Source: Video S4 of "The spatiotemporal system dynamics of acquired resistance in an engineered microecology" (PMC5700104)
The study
The authors built two non-motile E. coli strains. The "killer" constantly makes the diffusible signal AHL. The "prey" carries a circuit in which AHL bound to LuxR switches on a lysis protein; arabinose and IPTG induce LuxR. They follow both strains in space and time on rich medium.

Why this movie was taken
It is the condition without arabinose and IPTG, to compare with plates containing both. Prey (DZ10) was spread evenly over an LB plate (about 8.5 cm across), dried 10–15 min, then 7 µl of killer (NB003) was dotted at the centre. The plate was kept at 37 °C in a flatbed photo scanner and imaged every hour; the printed clock runs from 0 to 100 hr. Two panels show the same plate: apparently the raw scan on the left, and on the right the scan plus a red overlay estimating how fast brightness is changing locally (smoothed over about 5 hr). Red is not fluorescence.

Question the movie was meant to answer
How does bacterial growth across the plate change over time, and does it depend on distance from the central killer dot, when no inducers are added?

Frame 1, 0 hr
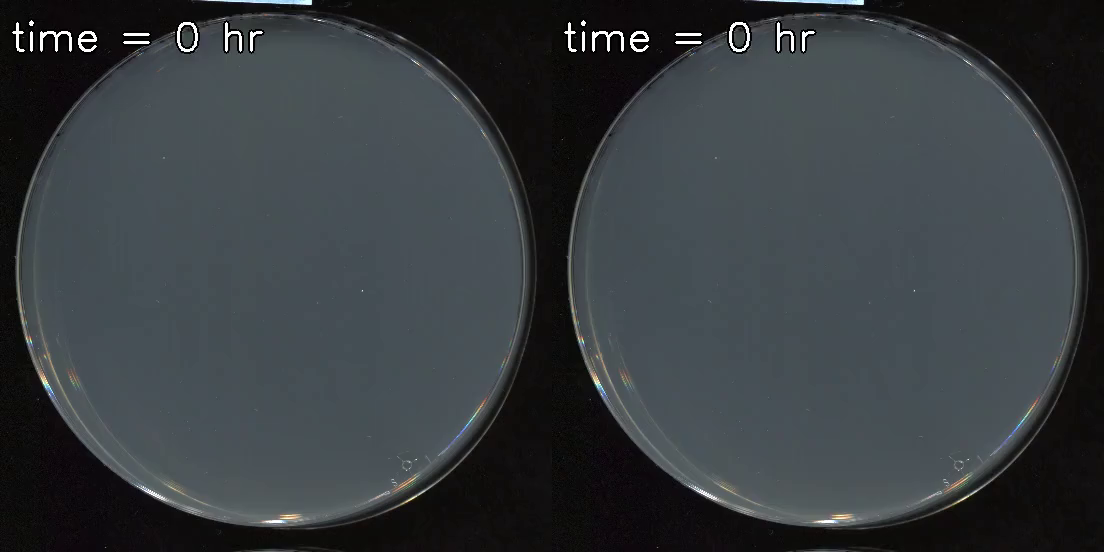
Two non-motile E. coli strains share one nutrient-rich agar surface. Killer cells (NB003), dotted at the centre, constantly make AHL, a small molecule that crosses membranes and diffuses through agar far faster than non-swimming cells can spread by growth. Prey cells (DZ10), spread everywhere, would bind AHL with LuxR, and that complex would switch on the lysis protein that breaks them open. Here arabinose and IPTG are absent, so prey should make little LuxR and be nearly deaf to the signal, though leaky expression could leave some sensitivity near the dot. The plate therefore tests how a lawn grows, slows and stops when killing is largely disarmed, and whether the killer still affects its neighbours through residual lysis or competition for nutrients.

At 0 hr the inoculum is still too thin to see. Contrast comes from light scattered by cell mass, and the agar is almost uniformly dark, with no lawn and no distinguishable killer spot. The overlay marks no brightness change, as expected before any growth, although a rate smoothed over about 5 hr says little at the first time point. The cells are probably in lag phase, adjusting to fresh medium and 37 °C, and little AHL can have accumulated yet.

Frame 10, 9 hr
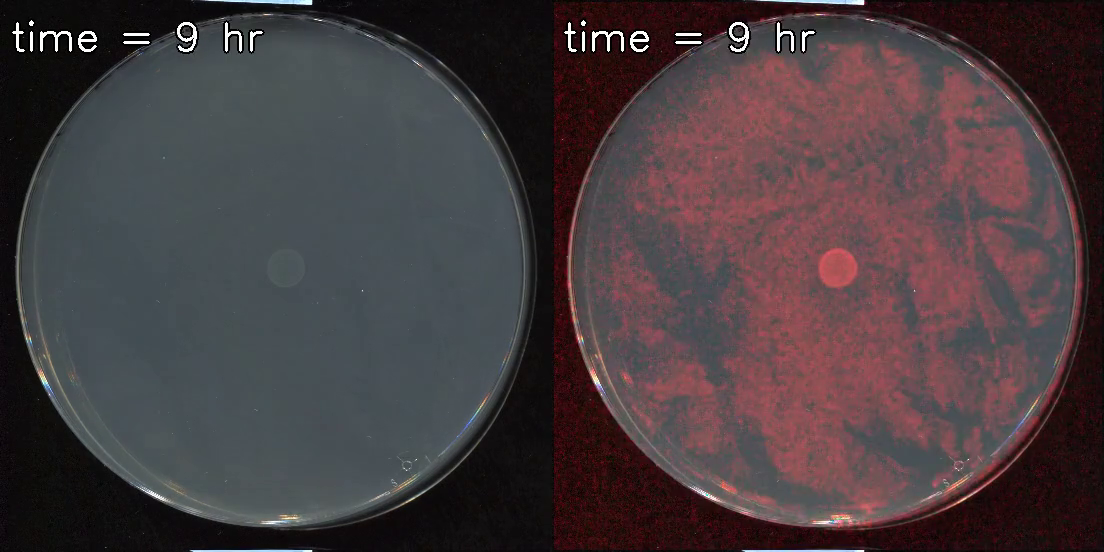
Both strains have left lag phase and grown thick enough to scatter detectable light, the killer first. NB003 cells appear at about 6 hr as a faint disc, while the prey's rate signal becomes widespread by 8 hr and covers most of the plate by 9 hr, though the lawn itself is barely brighter. The killer's lead probably reflects its dense inoculum: with exponential growth, a thicker start crosses the visibility threshold sooner, without dividing faster. The disc keeps nearly the same width, as expected for non-motile cells thickening in place.

Prey grow right up to the killer's edge, with no halo. At 8 hr the prey within about 5 mm of it are in fact among the first to show, ahead of most of the lawn, perhaps because they were seeded more densely. AHL has probably diffused about a centimetre by now, so this fits low LuxR, although lysis could still come later. The patches lacking signal are irregular and streaky rather than concentric, suggesting uneven spreading or drying of the inoculum; the weak signal sits near the noise, which also fills the area outside the dish. The blank overlay through 4 hr may partly reflect its smoothing window.

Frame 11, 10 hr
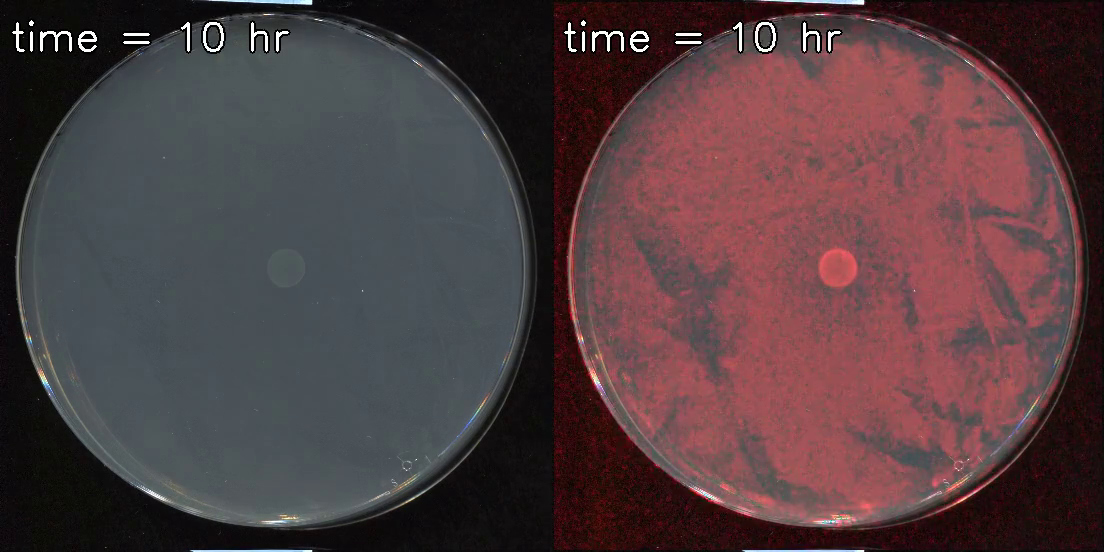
The prey lawn is now accumulating mass almost everywhere. Cells that were below detection at 9 hr have crossed the threshold, so the rate signal is stronger and more continuous, though the lawn itself still scatters little light. The remaining silent patches are shrinking but keep their streaky shapes and positions, which supports thin seeding there: fewer founders simply need more doublings to show.

A hint of distance dependence is also appearing. Prey within roughly half a centimetre of the killer were among the first to show, and they still carry about as much mass as the distant lawn, but they now gain it about a fifth more slowly and their signal is patchier. This is therefore a slowdown, not a late start. If it persists, the dense killer population may be drawing nutrients from its neighbours, or leaky LuxR may be allowing some AHL-triggered lysis; slower growth alone cannot separate these.

The killer disc keeps its width, and its rim brightens slightly faster than its middle, probably because edge cells have better access to fresh nutrients or started denser as the drop dried.

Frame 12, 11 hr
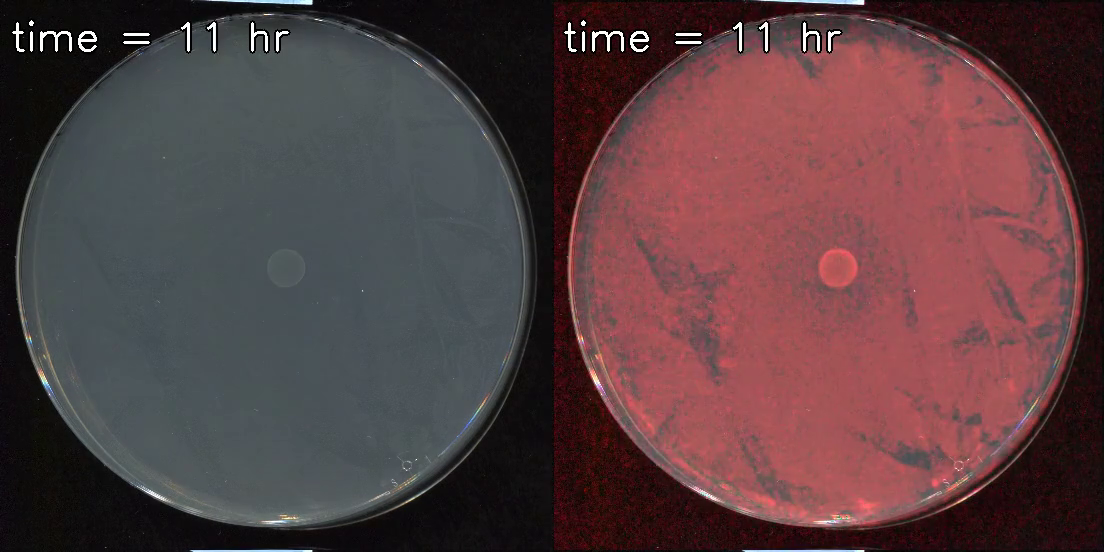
The prey lawn is closing into a nearly continuous growing sheet, while the killer population begins to slow at its centre. The streaky silent patches narrow from their margins by up to a few millimetres in an hour, far too fast for non-motile cells to spread by growth. More likely, sparsely seeded cells along the margins divided in place until they became detectable, with the thinnest cores still lagging.

Prey near the killer remain speckled and weaker, out to roughly half a centimetre or more from its edge, while more distant lawn has become smooth and has just overtaken them in mass. This strengthens the earlier hint of distance dependence. These prey started early and are slowed rather than cleared, so nutrient drawdown or mild leaky lysis both remain possible.

In the killer disc, the rate signal fades across the middle but persists as a rim. Crowded interior cells are probably depleting the nutrients and oxygen beneath and around them, whereas edge cells still draw on fresher agar.

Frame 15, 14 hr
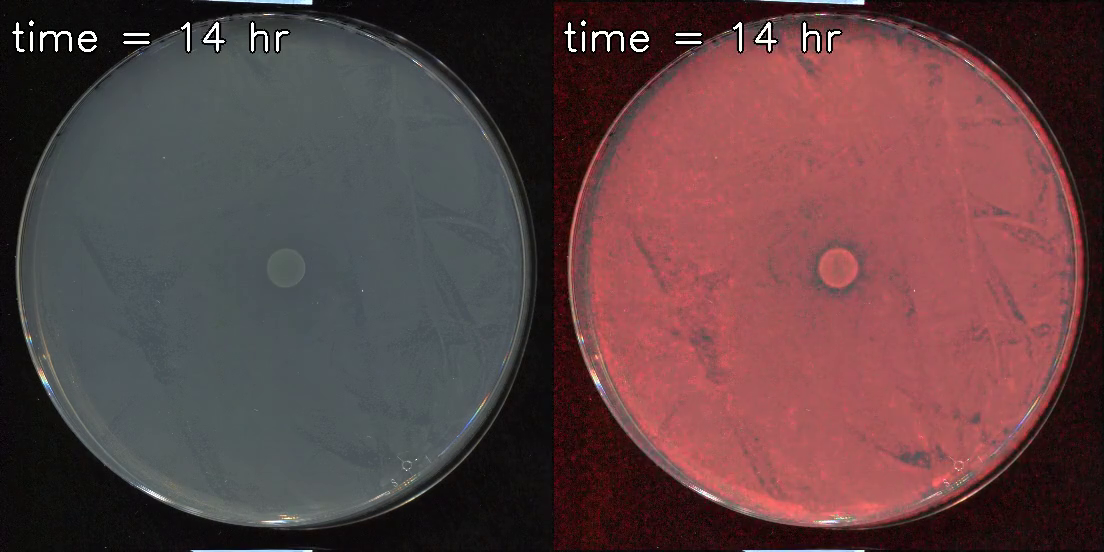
The prey lawn is now dense enough to scatter light clearly, and regions that began late are catching up. The streaks fill in as fine speckle, probably separate microcolonies from few founders. Around them and toward one side of the dish, cells now add mass faster than the smoother lawn, plausibly because fewer neighbours have left more nutrients per cell.

Distance from the killer clearly matters. The slow zone is strongest at 12 hr, reaching almost a centimetre, then largely fills in, leaving a narrow ring a millimetre or two wide against the killer's edge by 14 hr. The raw scan still shows thinner lawn well beyond that ring, so these prey fell behind while they were slowed and are now gaining mass again at close to the distant rate. AHL should be accumulating and spreading, so this recovery gives no sign of strong killing across the broad zone. In the ring, steep nutrient competition and leaky lysis both remain possible.

Killer cells keep thickening without spreading; their rim's advantage has weakened.

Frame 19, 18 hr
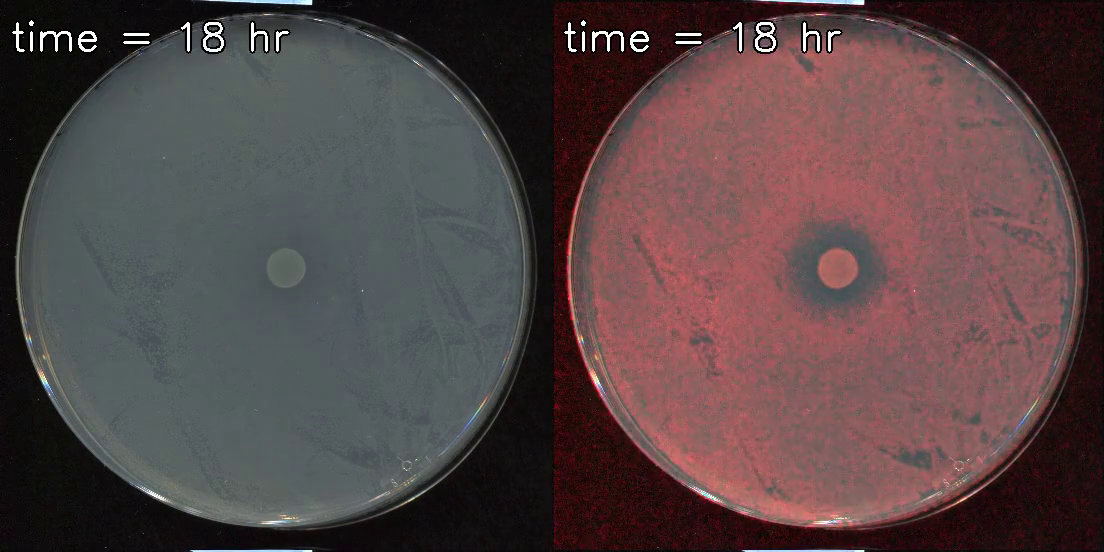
Prey next to the killer are now the first to stop accumulating mass. Their stalled ring widens from a millimetre or two to about 4 mm beyond the killer's edge, while NB003 itself keeps thickening without spreading. Growth there is therefore still possible, at least for killer cells, probably fed by nutrients drawn from the surrounding agar. The ring widens at a pace that nutrient depletion or AHL diffusion could each produce. The raw scan shows thin lawn but no obvious clearing, so prey may have stopped dividing, or leaky lysis may be offsetting division. My 14 hr argument against killing was too strong, since the recovery near the dot was temporary.

The wider lawn grows steadily until about 16 hr, then slows patchily, sharply by 18 hr, probably approaching stationary phase as nutrients or oxygen run short. Prey just outside the ring retain a slightly stronger rate than many distant areas, fitting growth that was slowed earlier and is still unfinished.

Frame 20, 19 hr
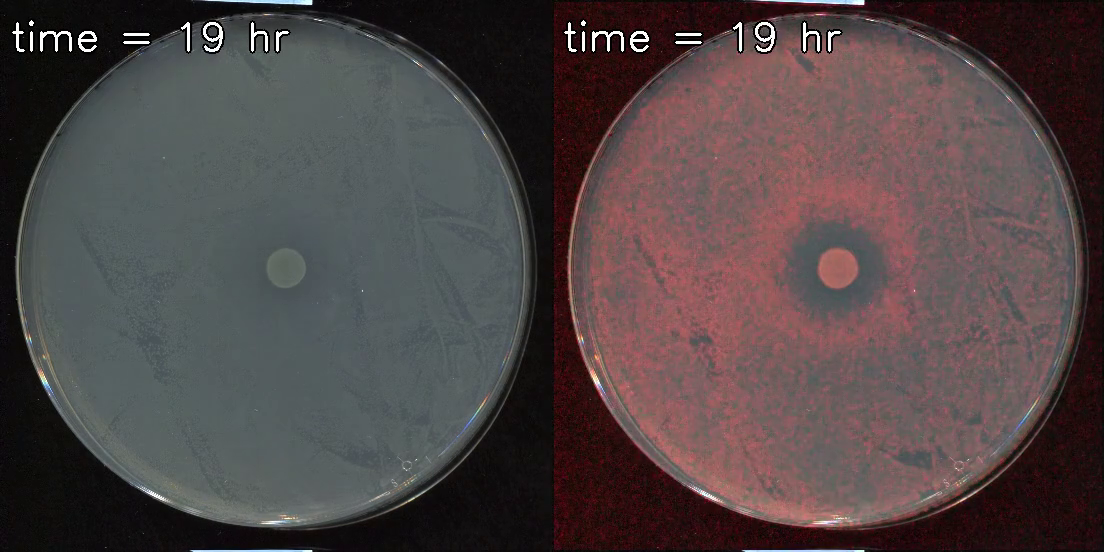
The prey lawn is moving into stationary phase from the outside in, while prey in a band around the stalled ring keep adding mass longest. Within an hour, the rate signal breaks up across most of the distant lawn, but stays strong from the ring's outer edge to roughly a centimetre from the killer. Much of this band lies where growth was slowed at 12 hr, so its cells probably still have nutrients that distant prey have used. The decline is uneven, with one side of the dish holding its rate longer, probably reflecting local seeding or drying.

The stalled ring widens by about half a millimetre and stands out more sharply. Late growth outside and arrest inside suggest two influences of the killer, but nutrient competition could produce both; leaky AHL-triggered lysis could contribute to the arrest. No clearing is obvious in the raw scan. Killer cells still thicken without spreading, perhaps supplied from agar beneath the stalled prey.

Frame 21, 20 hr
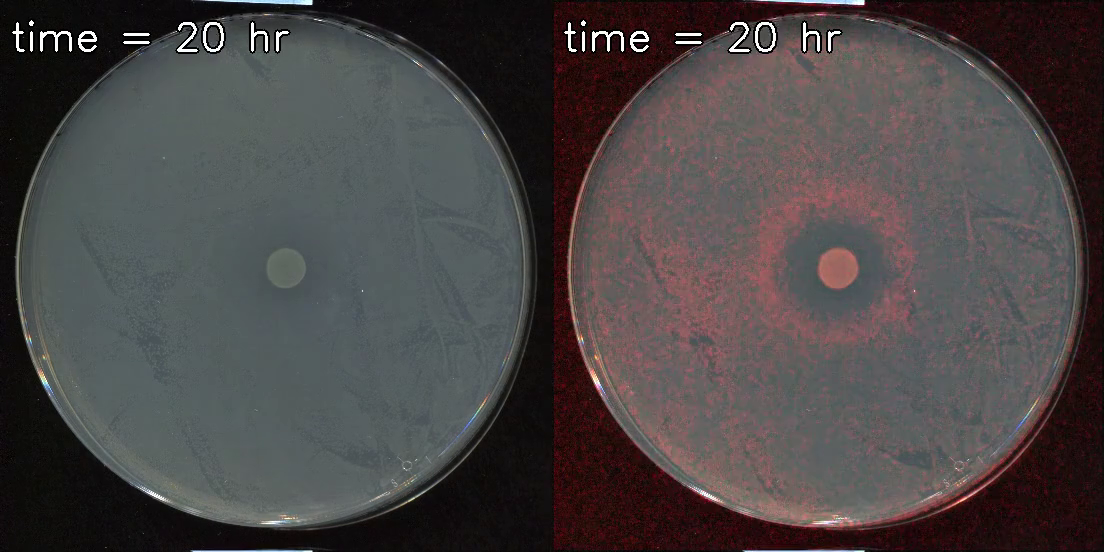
Most of the distant prey lawn is now entering stationary phase, leaving a band of late-growing prey around the killer. The distant rate signal thins to scattered speckle within an hour but persists in a band about 5–10 mm from the killer's edge, and more weakly in patches on one side of the dish. Because distant prey slow broadly and patchily, with some activity left near the rim, my 19 hr phrase "from the outside in" wrongly implied an inward-moving front. Smoothing over about 5 hr also blurs exactly when cells stopped.

The band's persistence supports the idea that prey slowed earlier are finishing growth on nutrients their distant neighbours have already used. Its inner edge retreats by perhaps half a millimetre as the stalled ring widens, so the killer's influence may still be spreading outward, through nutrient drawdown, leaky AHL-triggered lysis or both. The raw scan barely changes and shows no fresh clearing, so arrest is better supported than mass lysis. Killer cells keep thickening without spreading.

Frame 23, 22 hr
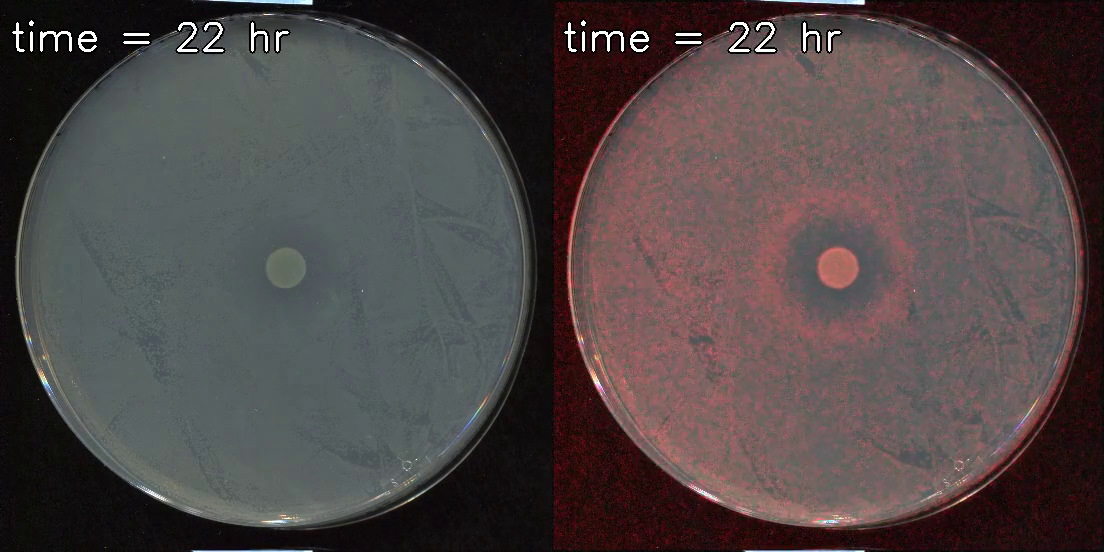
The prey lawn has slowed further and then apparently resumed gaining brightness, least of all in the stalled ring around the killer. At 21 hr the distant rate signal is at its weakest yet and the late-growing band stands out. By 22 hr the signal is back over most of the plate, so the band merges into it. If this is real growth, prey may be turning to a second food source: E. coli in rich medium often excretes acetate and consumes it later. However, the raw lawn gains only about 5% of what it has built so far and the dish rim also gains signal, so a small lighting change could contribute. Persistence over coming hours would favour regrowth, making my 20 hr "entering stationary phase" premature.

The stalled ring stays about 4–5 mm wide with a more diffuse outer edge, so its outward advance is not continuing clearly. Prey there share the rebound only weakly, gaining about half as much as distant prey, while the late-growing band and the killer gain most. Arrest and balanced leaky lysis remain indistinguishable. Killer cells still thicken in place.

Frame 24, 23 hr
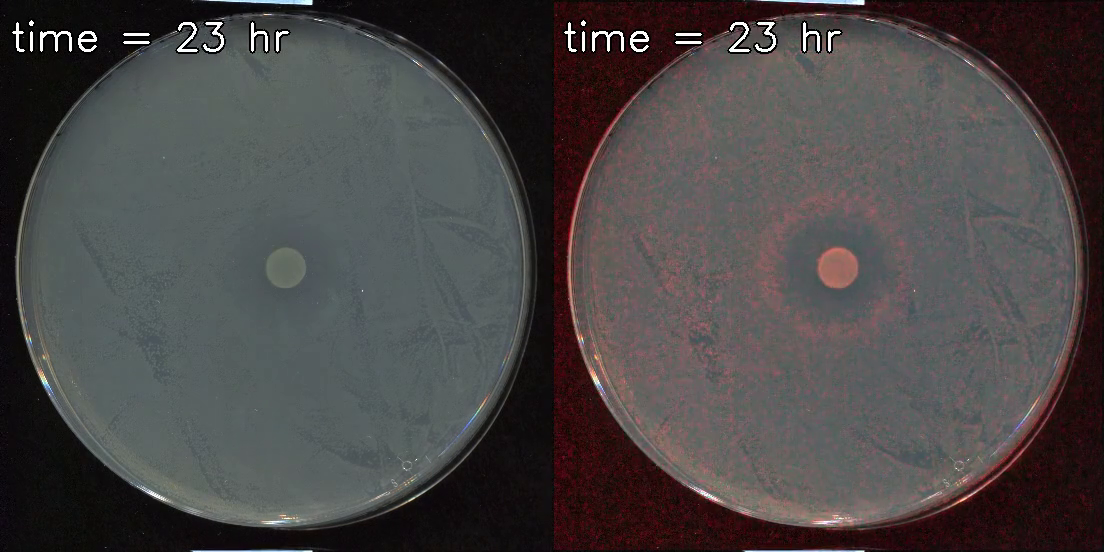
The distant prey have lost most of their rate signal within an hour, so they are probably close to a growth plateau. The signal thins to speckle across most of the plate. The raw lawn neither gains further nor loses the brightness it had added by 22 hr, so that step may have been a last small burst of real growth rather than a passing change in lighting. It has not continued, and so does not amount to a new growth phase on excreted acetate, although a brief use of acetate cannot be excluded.

Prey just outside the stalled ring again stand out as a faint band, roughly 5–10 mm from the killer's edge, and cells around some sparsely seeded streaks also keep a little signal. The band was slowed earlier and the streaks started late, so both may still be finishing growth on leftover nutrients.

The stalled ring stays about 5 mm wide, with any widening too small to trust. Its bulk prey show neither clear growth nor fresh clearing, which fits arrest better than mass lysis. Killer cells still thicken in place, now the plate's clearest site of growth.

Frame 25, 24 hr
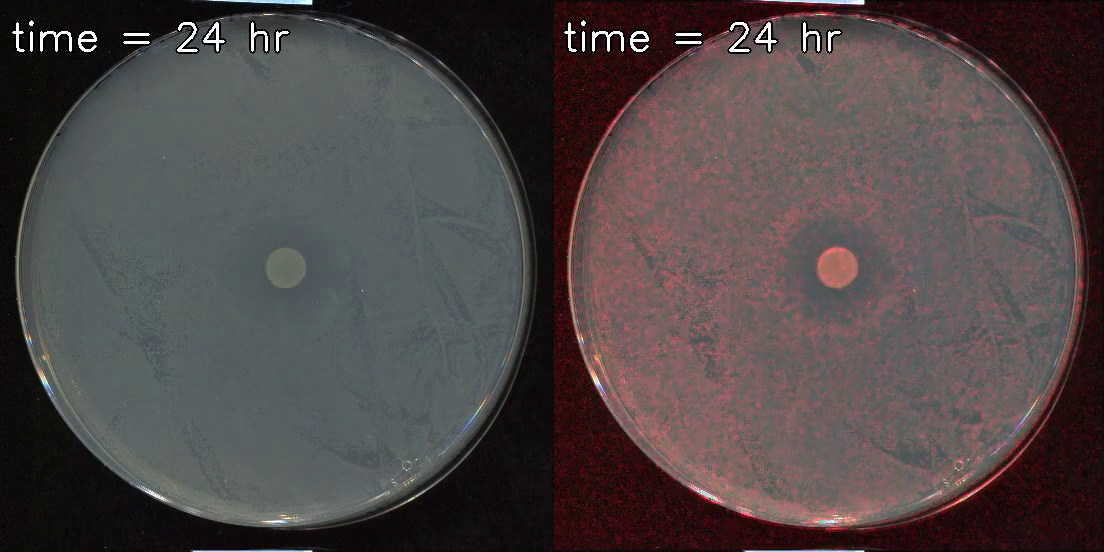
The prey lawn shows no convincing new growth phase; it is probably near its plateau, perhaps still gaining mass slowly. The rate signal returns across most of the plate within an hour, most strongly toward one side, and again swallows the late-growing band. Yet the raw lawn looks nearly the same. Cells several centimetres apart are unlikely to stop and restart together every hour, so this second swing after 22 hr favours small scanner changes over a clean switch to acetate, though slow use of leftover nutrients or acetate may continue underneath.

Prey in the ring around the killer still show no gain, and the ring remains about 5 mm wide. Its persistence through these swings supports a real local deficit in growth, but a thinner lawn would also respond less to a lighting change, so the contrast cannot measure arrest precisely. Without fresh clearing, nutrient limitation and leaky lysis balanced by division both remain possible. Killer cells apparently still thicken in place.

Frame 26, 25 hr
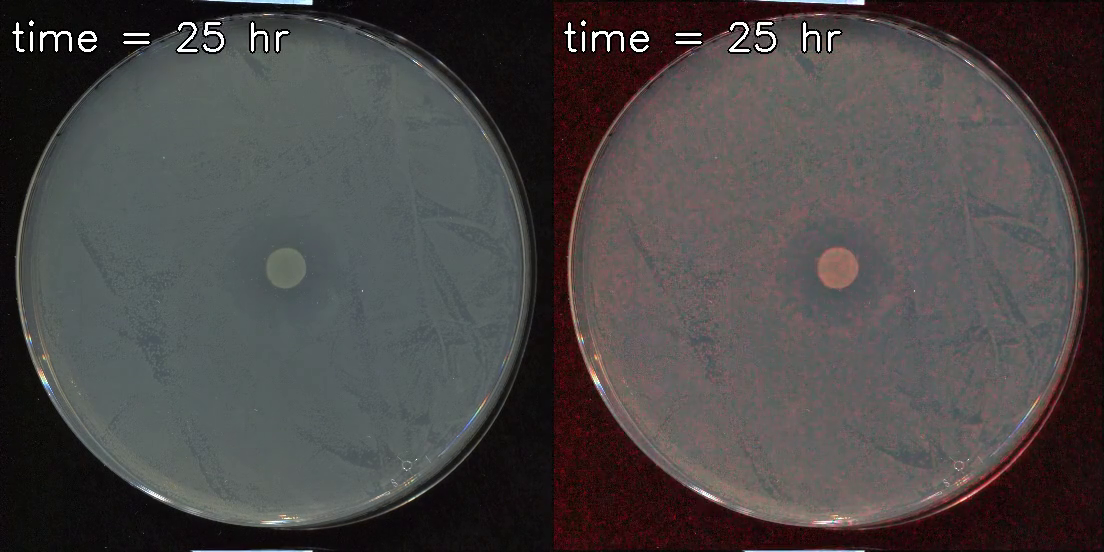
The prey lawn is settling near its growth plateau, with any remaining gain now too slow to separate from small fluctuations in the rate estimate. The rate signal thins across the plate again while the raw lawn looks almost the same, so the 24 hr return did not last. A third reversal in as many hours further weakens the idea of a switch to acetate, although slow use of leftover nutrients could continue underneath.

Killer cells remain the clearest site of brightening and keep nearly the same disc width, but their signal also softens. They may be slowing as their nutrient supply runs down, though part of that drop could be the same plate-wide swing.

Bulk prey around the killer still show no clear gain, in a ring of about 5 mm that has neither widened measurably nor freshly cleared. Within it, however, a few faint specks, fewer than ten, have now appeared in the raw scan, mostly within about 3 mm of the killer's edge. They are probably rare cells beginning to form colonies where their neighbours cannot grow. A stable, thinner lawn fits growth arrest after local nutrient depletion; leaky AHL-triggered lysis balanced by slow division would look the same.

